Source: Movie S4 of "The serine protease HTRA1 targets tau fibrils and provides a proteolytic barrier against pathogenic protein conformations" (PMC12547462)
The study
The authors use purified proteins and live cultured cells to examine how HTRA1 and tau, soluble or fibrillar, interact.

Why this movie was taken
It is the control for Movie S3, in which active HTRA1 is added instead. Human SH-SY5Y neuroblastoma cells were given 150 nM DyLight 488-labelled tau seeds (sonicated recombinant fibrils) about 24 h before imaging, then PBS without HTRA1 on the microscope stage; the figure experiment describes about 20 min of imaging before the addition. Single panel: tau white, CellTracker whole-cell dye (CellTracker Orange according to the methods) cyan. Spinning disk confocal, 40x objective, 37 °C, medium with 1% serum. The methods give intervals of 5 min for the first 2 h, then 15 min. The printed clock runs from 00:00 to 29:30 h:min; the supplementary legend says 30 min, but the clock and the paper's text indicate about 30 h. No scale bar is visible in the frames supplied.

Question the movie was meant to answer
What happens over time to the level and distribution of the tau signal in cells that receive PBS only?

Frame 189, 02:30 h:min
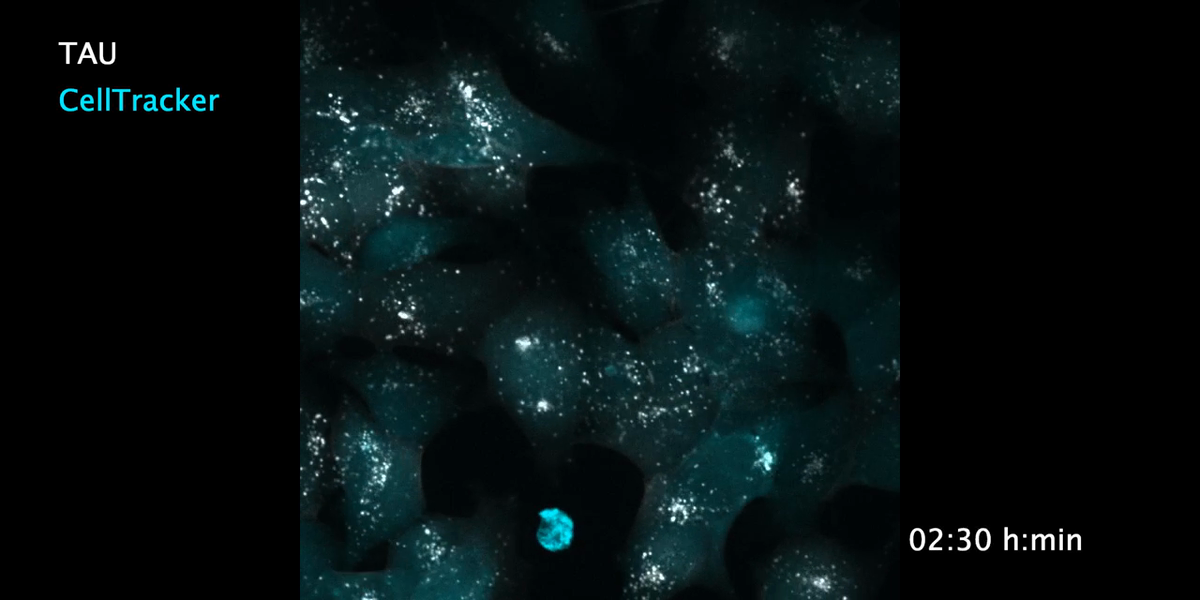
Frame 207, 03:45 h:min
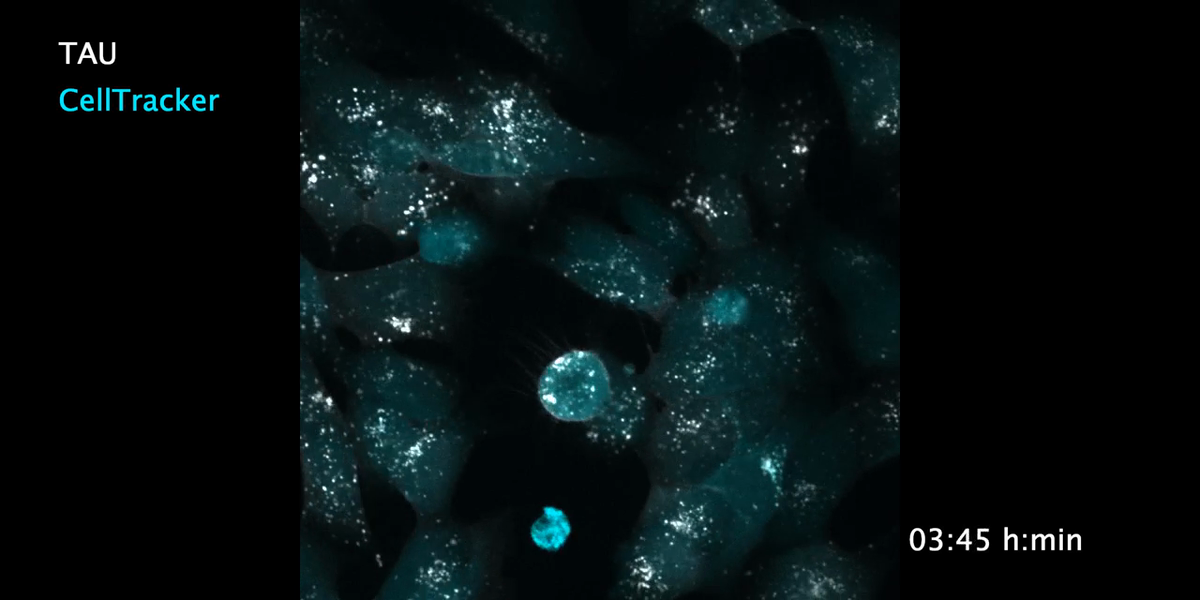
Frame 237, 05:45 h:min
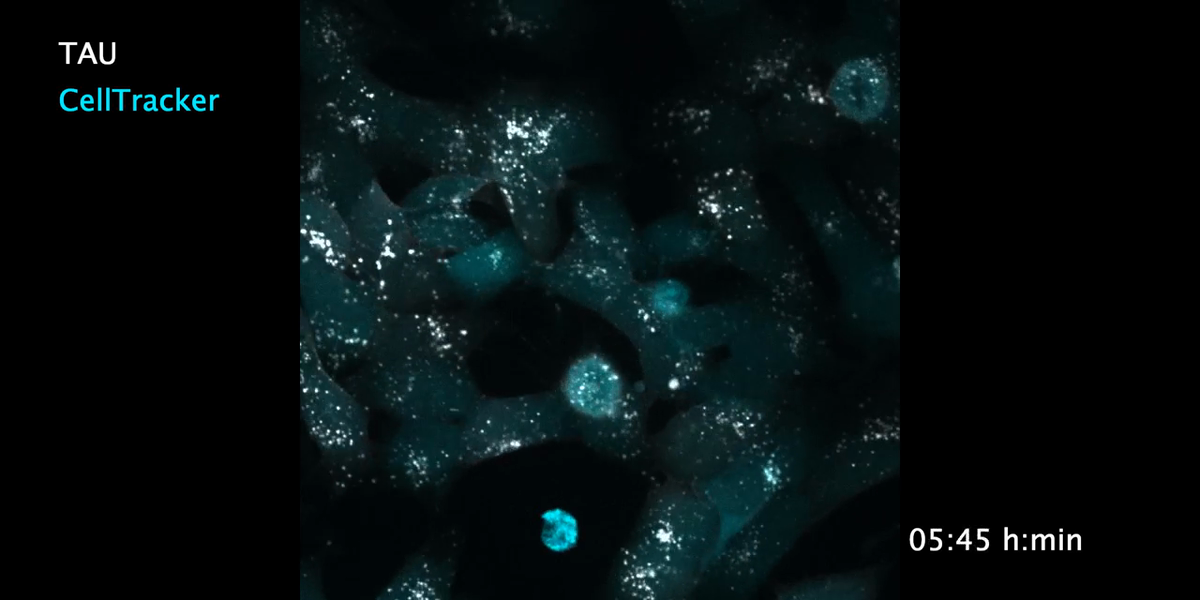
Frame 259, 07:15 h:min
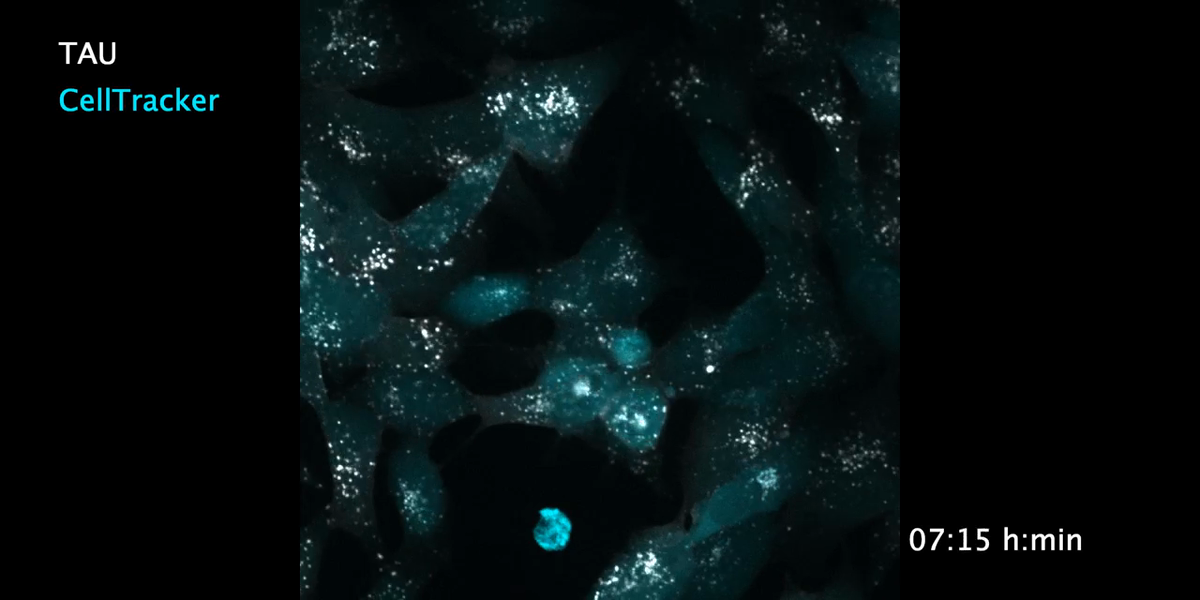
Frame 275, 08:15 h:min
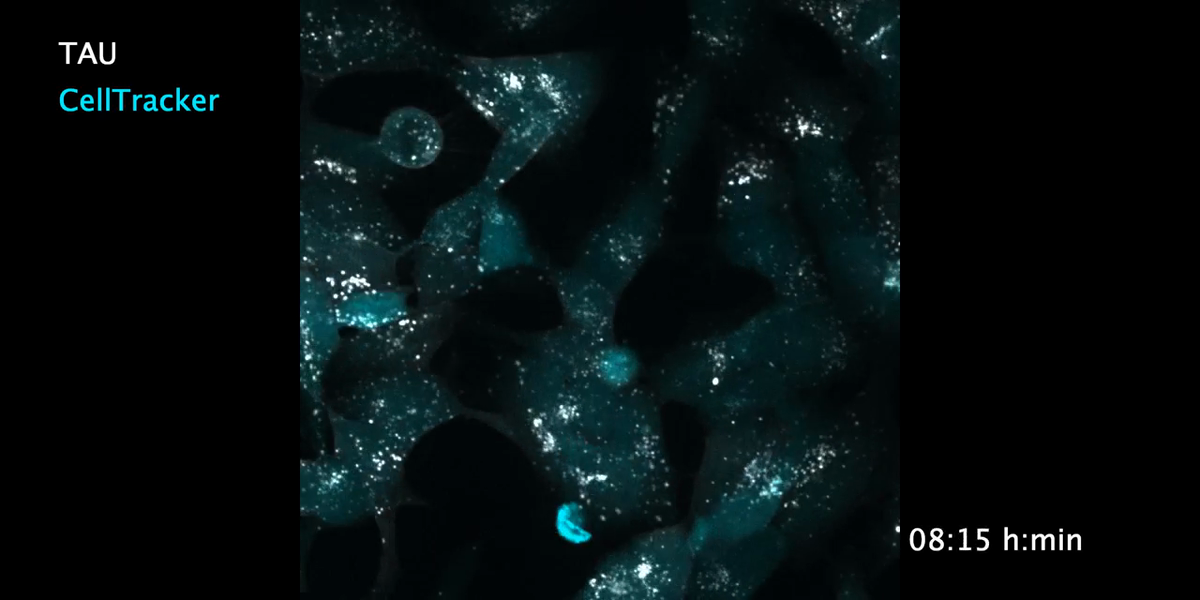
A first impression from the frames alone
A thin continuous tau rim at the cell edge suggests a non-punctate, surface-associated tau pool long after seeding. Seen: beside the puncta, several cells show a smooth pale line along the outline where the margin stands tall or is under tension; it is clearest as an arc on a lower-left cell at 14:00 and around the dye-poor lobe at 20:00. Known: tau fibrils bind heparan sulfate proteoglycans at the cell surface in other work. Inference: some seed may remain on the plasma membrane about two days after addition, and it would be the pool most directly exposed to a secreted protease such as HTRA1, so losses in the treated movie could mix a surface fraction with internal cargo. An edge-on membrane or out-of-focus light would also brighten a rim.

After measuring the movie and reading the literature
Tau label also outlines some cells
In some cells fed fluorescent tau fibrils a day earlier, part of the tau label forms a thin continuous line along the cell edge as well as dots inside, but whether that line is tau on the outside of the cell was not tested.

Nothing here proves that the label is outside the cell: that needs a quencher, trypsin or heparin wash, which the files do not contain.

Labelled tau fibrils added to cells first meet the surface and are then taken into vesicles. This movie mostly shows the second stage, bright dots. The reader noticed pale outlines and suggested a surviving surface pool.

The outlines are real in particular cells. Of 7 measured in S4, 5 have a clear rim, 1 is weak and 1 has none. In two daughters at 04:30, tau rises from 10-12 inside to 37-42 at the margin and falls to 9-11 outside, along 97-98% of usable rays, while dye only declines. The 14:00 arc peaks at 144 over 11-17, the 20:00 lobe at 51 over 10, neither with a dye peak. A bright dye-only dead cell gives no tau signal, which rules out the overlay as the cause. Retraction fibres beside the dividing pair also carry tau label. In S3, 3 of 6 inspected sites show an edge line, one of them clear. S1 and S2 cannot be tested.

Against a general claim: the ray test failed on the central cell at 04:30 and, with a badly placed centre, on the lobe, and pooled cell edges have no absolute rim, with a ratio of 0.62-0.94 in S4. A membrane film seen face-on in flat cells would behave so, but that is inference.

A volume dye shows no shell, so membrane-associated label is the simplest cause; edge-on viewing makes it visible. The paper's Fig. S4I shows whole outlines appearing after seeds, over a near-black start, without comment in the passages I read. Tau on the outer face is my best reading, at about 55%. Label just under the membrane, or dye on surface proteins after NHS labelling, are each about 18%. Persistence is not shown either: molecules may rebind or recycle.

For HTRA1, the paper measured tau over the entire cell area, so surface tau would count as cellular. In S3 dim signal falls more than the mean (77% against 59% by 10 h; control 24% and 13%), but clipping biases this, rim and inner signal fall together, and one treated cell keeps a rim at 16:00. This leaves the consequence untested.

Membrane binding of tau fibrils is known; the nearest paper I opened is PMC6356061, and others remove the surface fraction before measuring uptake. What is left as new is small: a late time point, about 26-44 h after addition, and one dividing pair with labelled fibres.

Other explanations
1. Sub-membrane vesicles or label at the inner face or cortex, about 18%. For: cannot be resolved from the outer face. Against: 97-98% continuous rays in the two daughters, and labelled fibres.
2. Dye rather than tau at the membrane (surface proteins labelled by leftover reactive NHS dye, or cleaved or free dye), about 18%. For: fibrils were NHS-labelled, no free-dye control found. Against: tau-channel intensity keeps rising for 30 h after seeds in Fig. S4J, which fits uptake but does not exclude it.
3. All others together, about 9%: out-of-focus light (against: the volume dye in the same cells has no shell), bleed-through or autofluorescence (against: dead cell red 0; near-black before or without seeds in Fig. S4I and S4C, checks, though display-scaled and S4C is another setup), compression (against: the sharp dead cell gives no false rim). Edge-on geometry makes a membrane film visible and so belongs to the best explanation.

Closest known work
Nearest: PMC6356061 (opened in passages): fibrillar tau binds the neuronal plasma membrane, diffuses laterally and clusters. Same: exogenous fibrils at the membrane. Differs: primary neurons, clusters rather than a continuous line; in tissue the signal decreased over 24 h.
PMC13671035 (opened in passages): HSPG-bound surface tau, removed with trypsin; tau left at the membrane proposed as seeding-competent. Differs: HEK cells and iPSC neurons, 4 h exposure.
PMC11686972 (opened in passages): quencher used to remove the surface fraction in 24 h uptake assays.
PMC5913225 (opened in passages): HSPG sulfation; trypsin and 4 C controls.
PMC4436700 (opened in passages): tau fibrils and surface APP in SH-SY5Y.
PMC11710292: search abstract only. PMC3746848: unavailable.
Left as new: an edge line at about 26-44 h after addition in a few SH-SY5Y cells, including one dividing pair with labelled retraction fibres. The search was limited.

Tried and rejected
- Pooled edge/inner ratio as a rim detector: below 1 in both movies; the claim is limited to the counted cells.
- Rim before puncta in S3: inconclusive, near the display floor.
- S1 and S2 as tests: background removed.
- Rim in the dye channel (the reader's own refutation): not found where profiled. Unseeded cells: no movie; only near-black panels in Fig. S4C and S4I.
- One ray script stopped on an S3 cell with no usable ray; replaced by line profiles.
- Corrected since the first version: one S3 edge value (03:30, left cell) had been read at the wrong position and is now 38 over 15-28; the round cell without a rim and the rimless S3 sites are now counted.

